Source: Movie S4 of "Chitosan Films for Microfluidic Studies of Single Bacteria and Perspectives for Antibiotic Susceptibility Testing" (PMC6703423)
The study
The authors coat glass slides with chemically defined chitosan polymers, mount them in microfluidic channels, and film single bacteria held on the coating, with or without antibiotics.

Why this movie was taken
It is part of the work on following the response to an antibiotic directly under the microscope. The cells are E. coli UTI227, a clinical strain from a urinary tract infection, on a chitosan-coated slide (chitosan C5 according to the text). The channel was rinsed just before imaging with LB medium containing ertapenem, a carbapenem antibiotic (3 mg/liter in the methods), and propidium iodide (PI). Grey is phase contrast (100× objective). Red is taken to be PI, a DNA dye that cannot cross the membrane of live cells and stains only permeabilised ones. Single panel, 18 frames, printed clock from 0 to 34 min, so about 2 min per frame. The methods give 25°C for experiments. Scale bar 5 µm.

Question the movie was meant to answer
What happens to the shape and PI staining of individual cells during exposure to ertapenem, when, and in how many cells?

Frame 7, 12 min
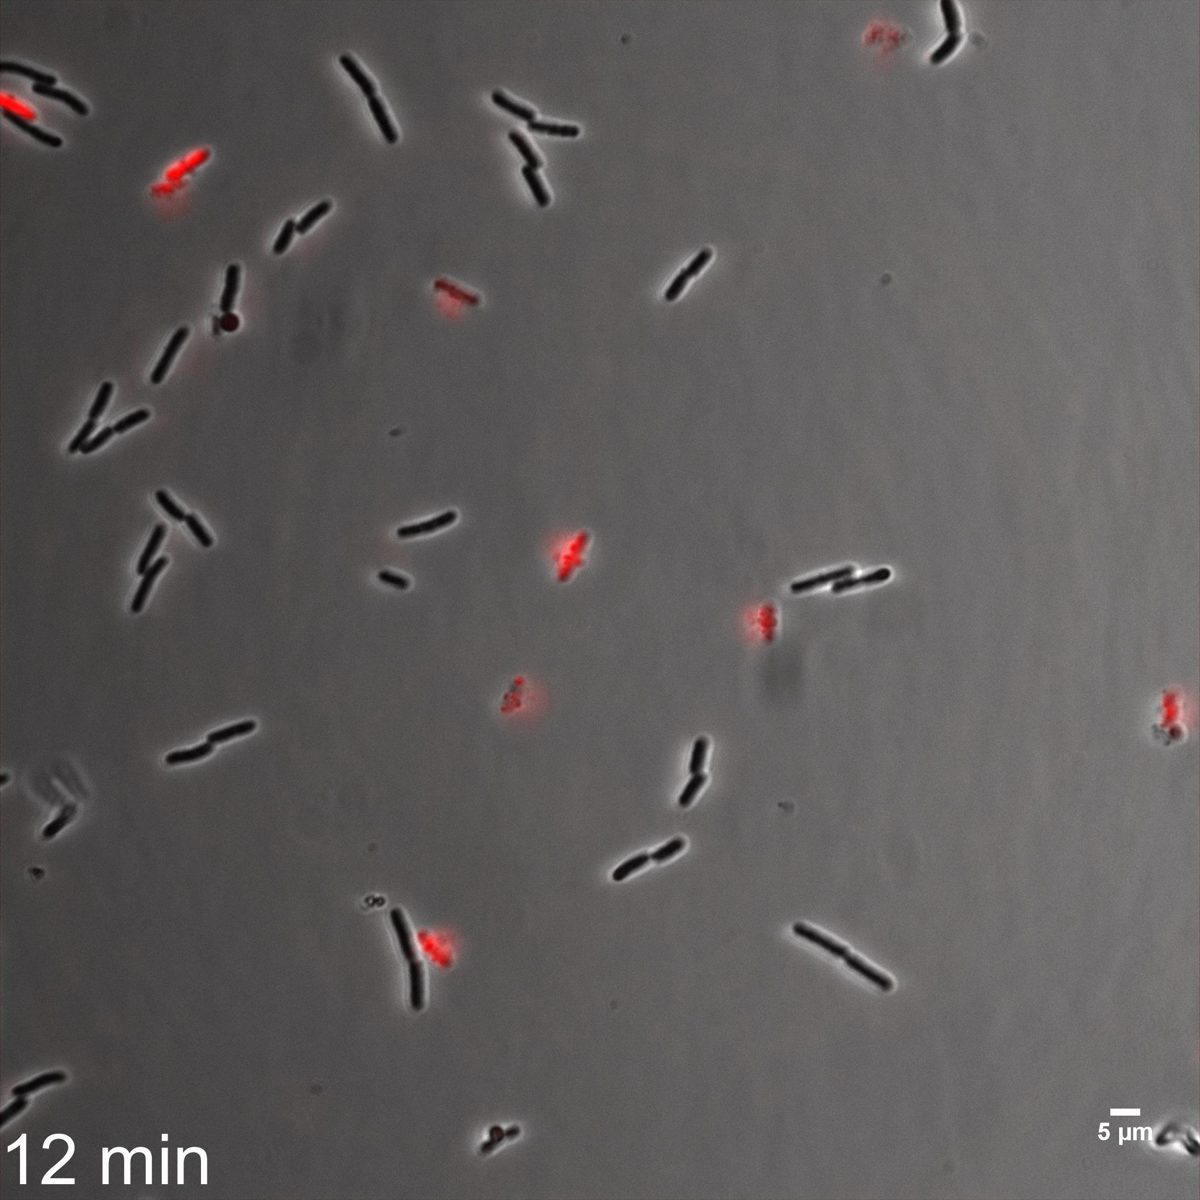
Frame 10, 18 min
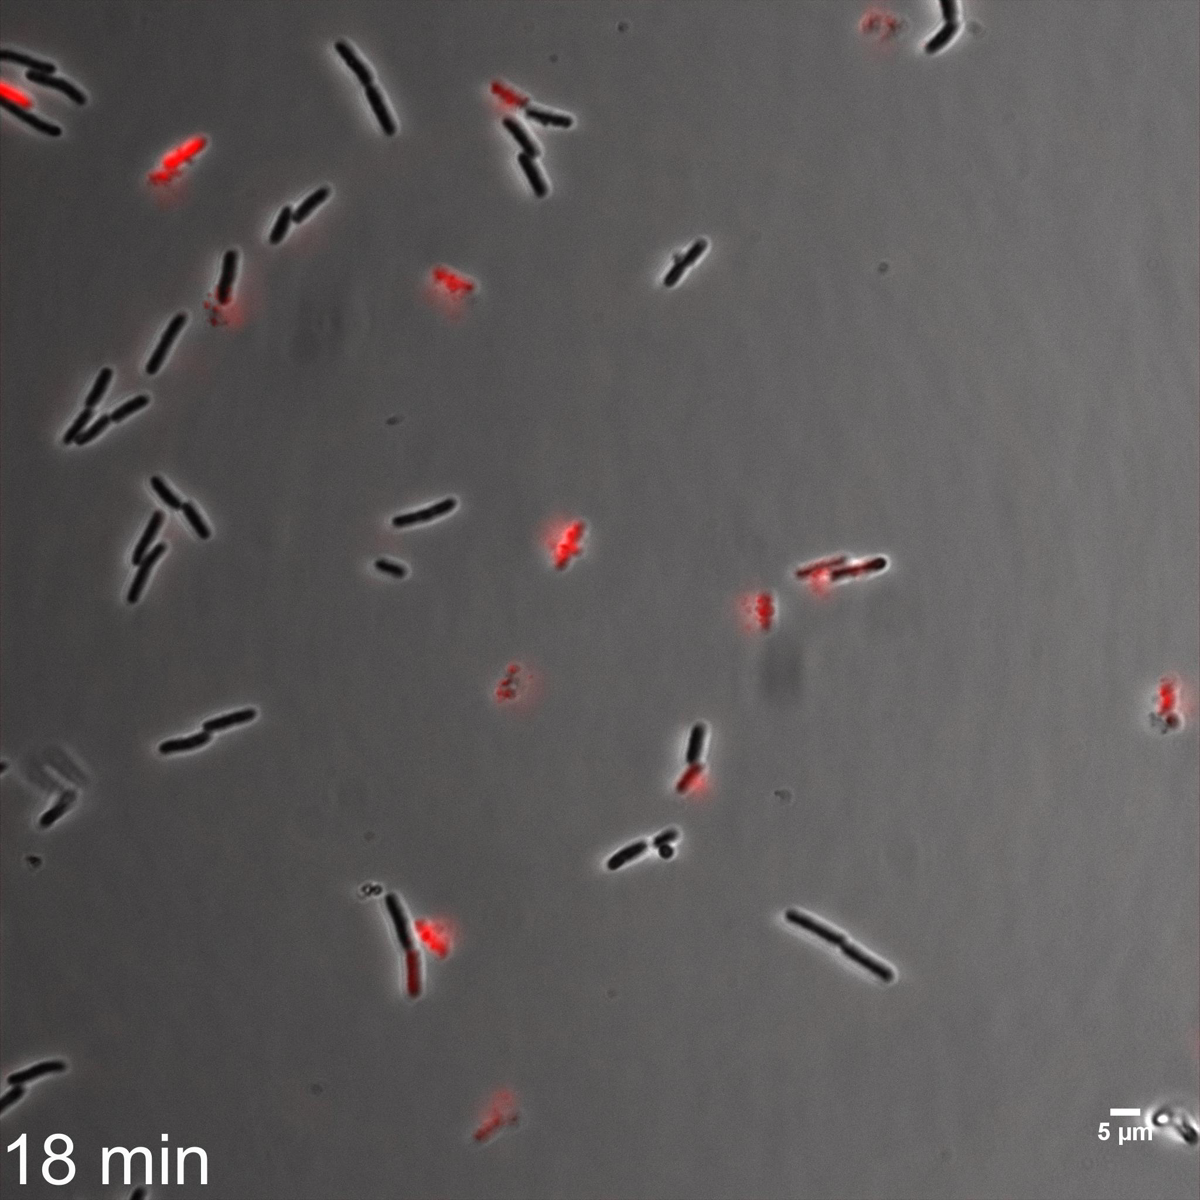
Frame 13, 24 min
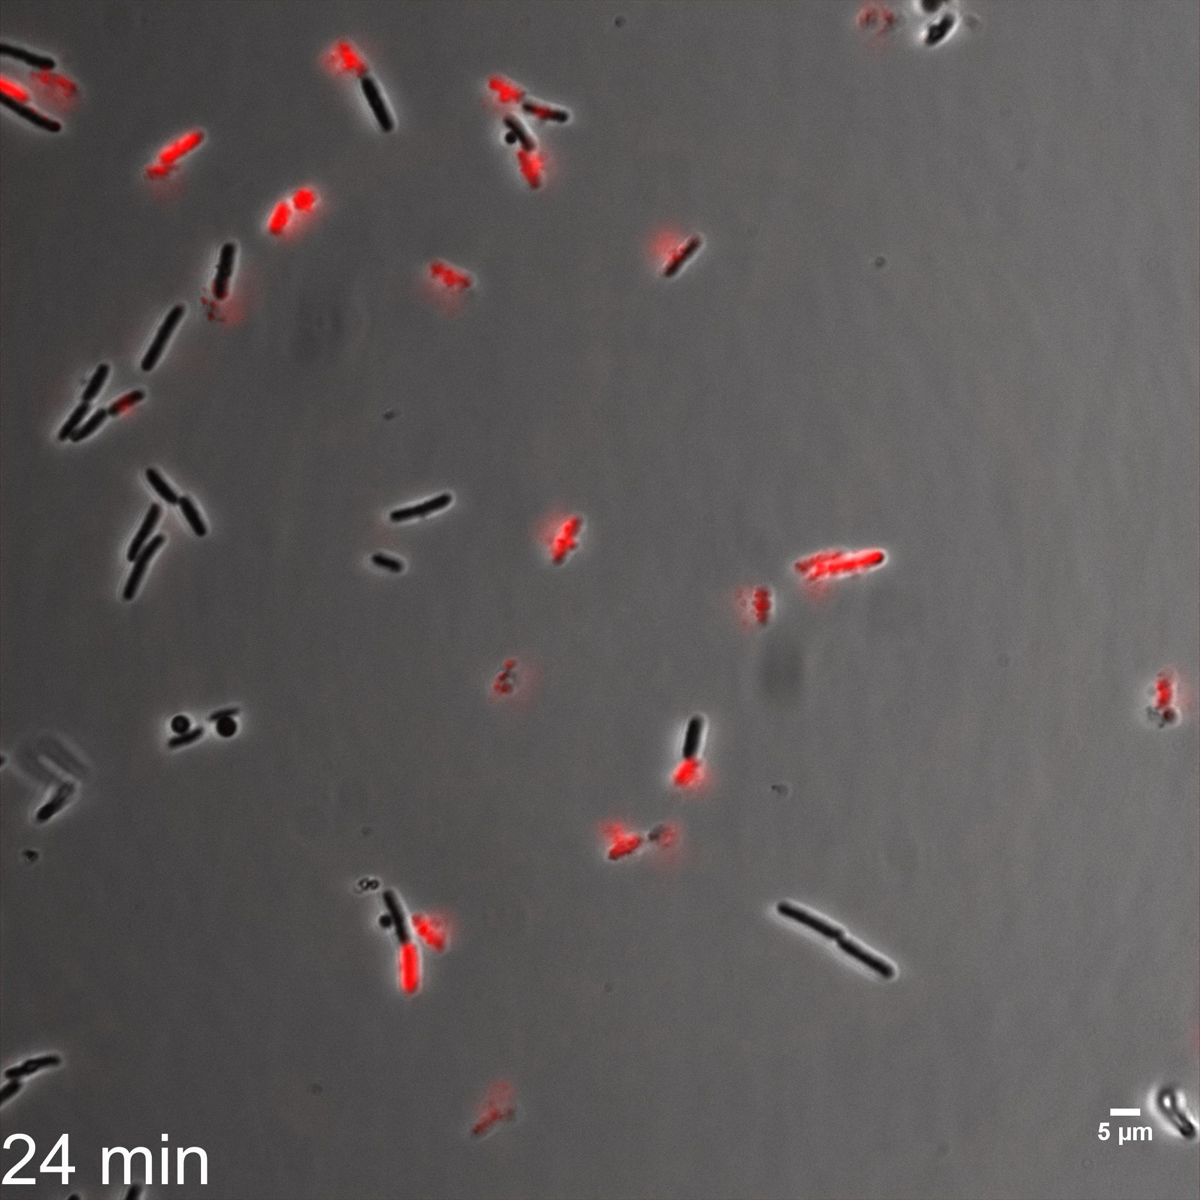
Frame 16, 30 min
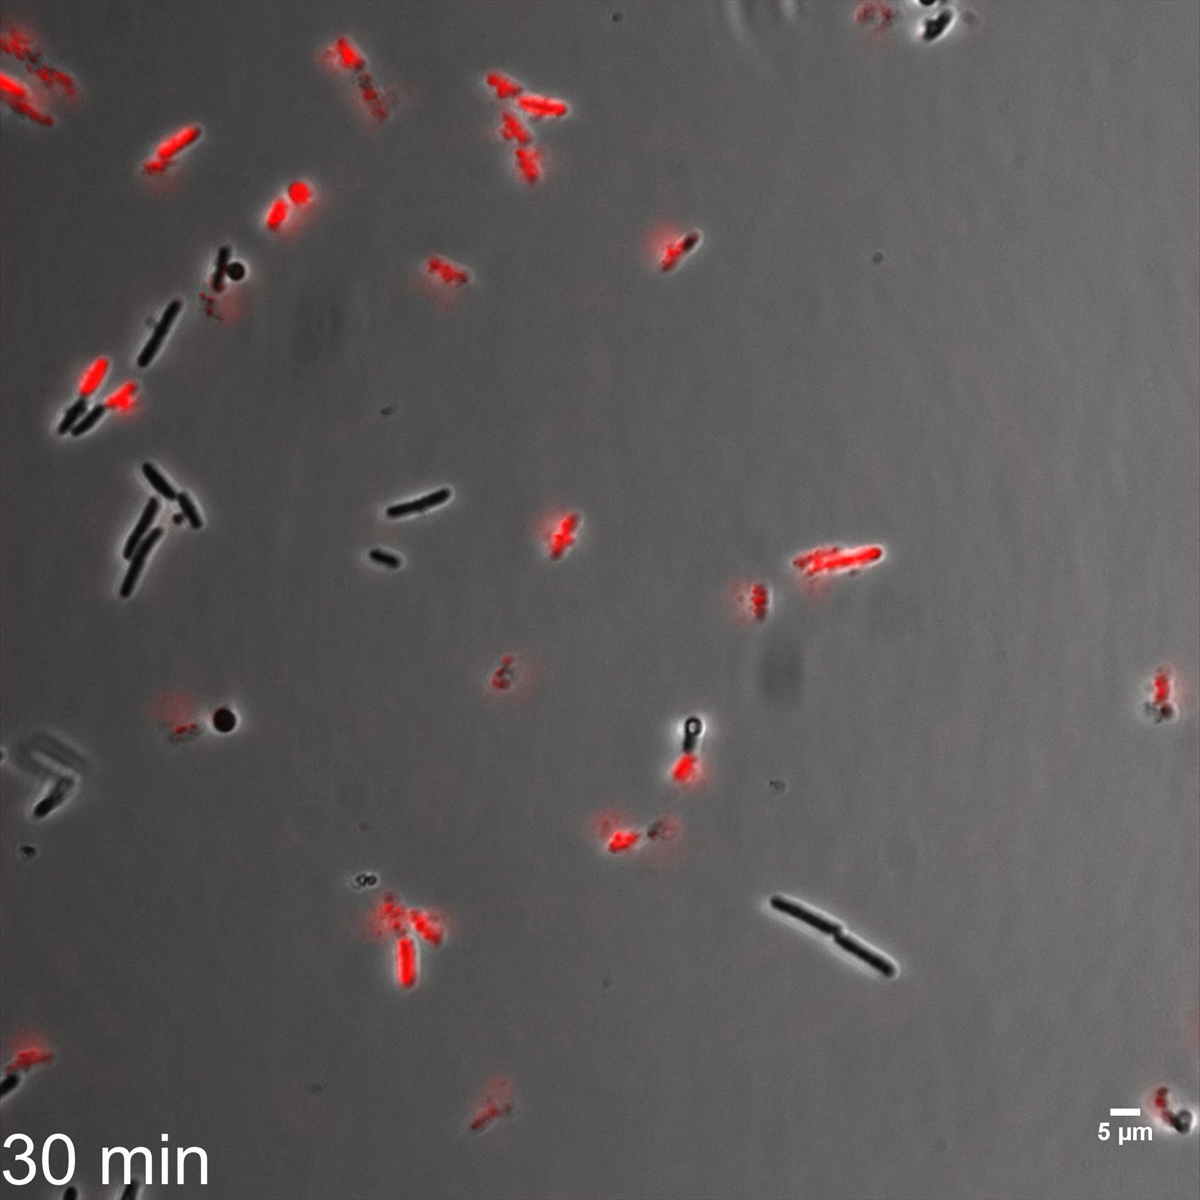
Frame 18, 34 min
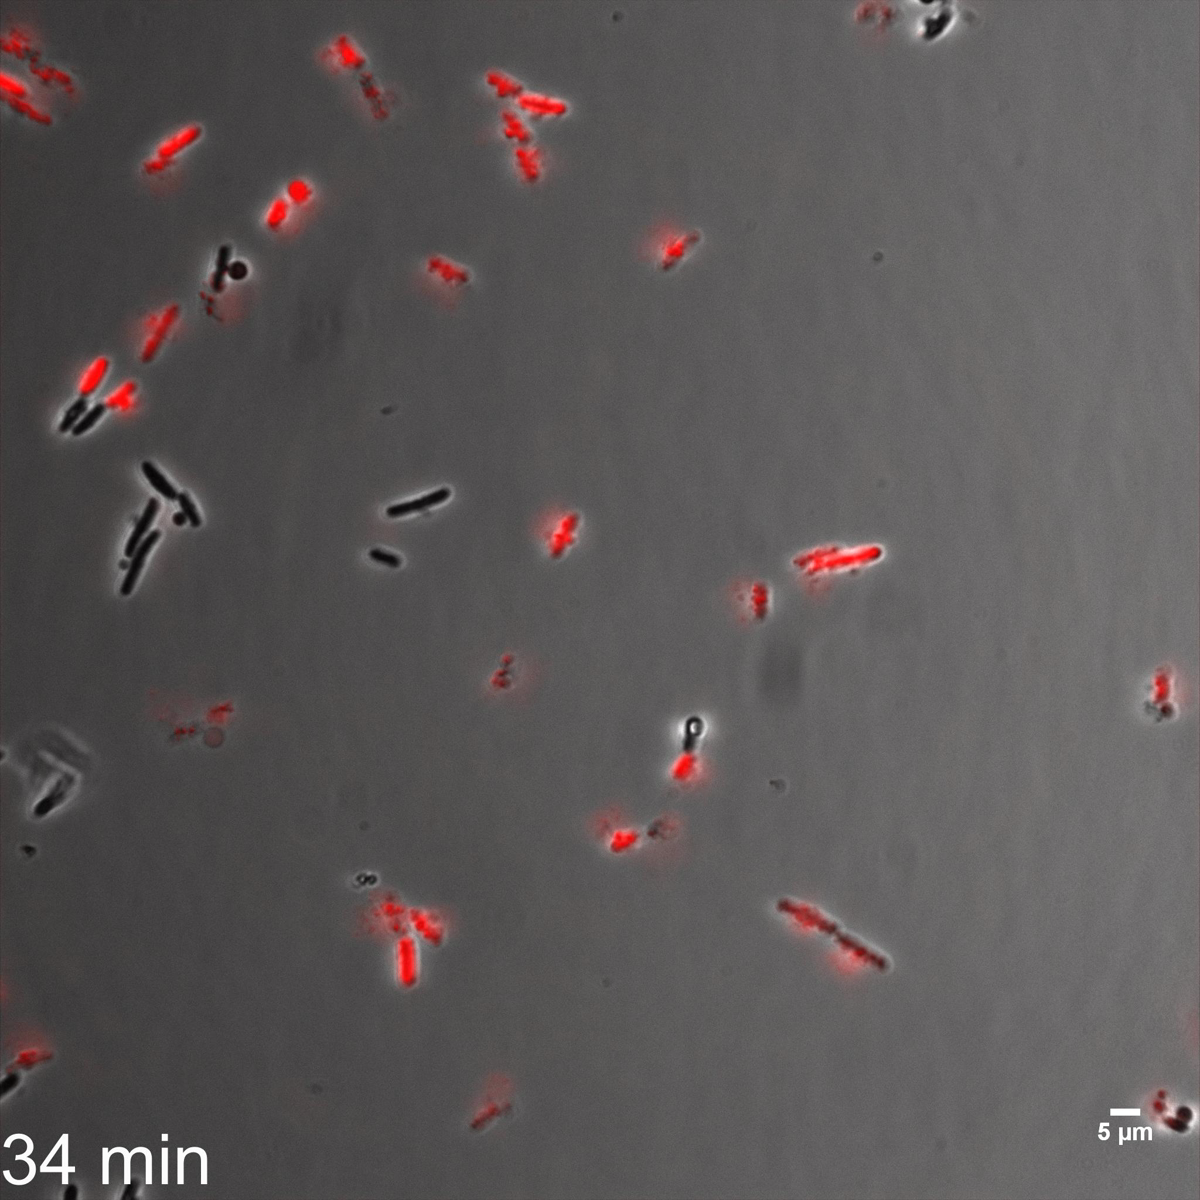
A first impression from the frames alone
A rod already admitting PI rounds into a smooth, bright sphere and stays whole for 12 min. Both sisters are dark rods at 18 min. At 20 min one is bright and the other is dimly stained but still rod-shaped. By 22 min the dim one is a compact bright body, which remains round and bright to 34 min with little haze. This is the reverse of the bulge-then-stain order. If PI entry meant full loss of the barrier, turgor should vanish and nothing should drive rounding. Inference: the first leak may pass small solutes such as PI but hold macromolecules, so colloid-osmotic (Donnan) pressure or membrane tension rounds the protoplast as the wall fails. The alternative is that rounding occurred between frames while the leak was still minor.

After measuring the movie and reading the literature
One leaking bacterium rounds up after dye enters
In one E. coli cell treated with ertapenem, a dye that marks leaky membranes was already inside while the cell was still a rod, and within the next two to four minutes the cell became a dark, nearly round body that stayed in one piece to the end of the movie; six other cells caught at the same stage did not round.

Said first: the test that would decide the mechanism, whether protein stays inside while PI enters, cannot be run, because the movie has no protein or membrane label and takes one frame every two minutes. The cause of rounding is therefore untested, and most comparable cells (6 of 7) do not round.

What is seen is sound. Two sister rods of E. coli grow until 18 min in ertapenem. At 20 min one is bright with PI and a fifth shorter; the other is still a phase-dark rod but PI is inside it (2 -> 72, unsaturated). At 22 min this second cell is compact with a short tail, at 24 min round, and it stays in one piece to 34 min. Neighbour glare and channel offset do not explain the dim staining. So in this cell dye entry preceded rounding at two-minute resolution. Elsewhere in the field dark bulges appear on rods and later burst or stain, though some intact spheres are already faintly red.

Several measurements go against the first reader's explanation. Red material lies outside the rod's flank at 20 min, beside a rough outline, so the breach probably passed more than small solutes. Estimated volume fell 11-14% in the rounding frame, and surface by about a quarter; swelling pressure should not shrink the cell. These fit a membrane drawing up once its wall no longer holds it. In favour of some retained osmotic pressure, the sphere enlarged by about a quarter between 26 and 28 min at every threshold while the sister did not. A local lift in focus or escape from residual wall could look the same.

I therefore favour, as inference, wall failure with a partial leak and recoil of the protoplast, perhaps followed by swelling. A single rupture caught part-way is a serious rival.

Count: seven cells were caught as dim, still-dark rods. One became a sphere, one a Y, two became ragged and three stayed rods. Movie S3 has no dye and cannot test the order.

The paper prints this very pair in Fig. 3e, with the dim rod at 20 min and the round body at 30 min, but its text uses PI only as a death marker. The nearest paper opened describes bulging, swelling and lysis under beta-lactams; others link spheroplast swelling with PI uptake or show swelling before dye entry. What remains new is the order of events in one cell, and the search was limited to titles and abstracts.

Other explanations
1. One rupture event seen part-way (about 25%): frame 11 caught the first seconds of a breach that let PI in and collapsed the shape. For: flank haze, rough outline, 7% shortening, sister stained in the same interval. Against: does not by itself explain the late enlargement. Not separable at 2 min.
2. Passive rounding by membrane tension or elastic recoil only (about 30%, overlapping the best account). For: surface and volume estimates both fall at frame 12. Against: later enlargement, unless that is a lift in focus or escape from residual wall; the sphere moved about 2-3 px beyond drift then.
3. Donnan pressure drives the rounding, the first reader's inference (about 10%). For: late enlargement only. Against: volume is lowest in the rounding frame; DNA-like haze outside argues against a solute-only leak.
4. Optical artefact: glare, channel offset, or lag between phase and PI images (about 5%). Against: checks. A lag of seconds cannot be excluded and would favour rival 1.
5. Rounding before PI entry: excluded at this resolution for the cell as a whole, since the frame 11 phase image is a stained rod.

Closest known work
Nearest, opened (keyword passages): PMC8372035, Understanding Beta-Lactam-Induced Lysis. Same: E. coli, beta-lactam, envelope failure, bulge in seconds, swelling in minutes, then lysis. Differs: bulge first; the keyword search found no PI/shape sequence. 
Also opened: 
- PMC13712847 (Shewanella spheroplasts): more PI uptake goes with more spheroplast swelling; other species, bulk PI at 6 h, no single-cell order. 
- PMC8055701: membrane damage and leakage, SYTOX Blue; cells condense, no ampicillin cell did. 
- PMC11612287 (complement on E. coli): 5-10% swelling before dye entry, opposite order. 
- PMC9686504 (carbapenem time-lapse): population readout every 15 min, no relevant shape sequence found.
Not opened: PMC8575126, PMC5007472.
What is left as new: only the order, PI entry then rod-to-sphere, in one beta-lactam-treated E. coli cell, already pictured in Fig. 3e without comment. Ten searches matched titles and abstracts only, so absence is weakly supported.

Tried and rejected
Glare from the sister and red/phase misregistration: rejected. Global focus change at the enlargement: field sharpness flat (1.48-1.50) and sister unchanged; a local lift of the sphere is not excluded. Generality, against the claim: of the six other dim-first rods three keep a rod outline (lower cell of the vertical pair, right cell of the bright pair, top-middle right), two become ragged (centre; near (258,681), whose late small masks are fragments) and one becomes a Y (V-group right; aspect ratio 4.3 -> 2.1, solidity 0.90 -> 0.75). Tracking failed before frame 13 for the vertical pair and fused neighbours in the bright pair and centre cell, so these were judged by eye from the montage; the six are those found in the frames examined, not a full census. Dim red is also visible in some intact dark spheres before they burst, so 'unstained bulge, then stain' is itself not strict. PI kinetics after frame 11 are lost to saturation. First crops (first part of 19) missed the target.

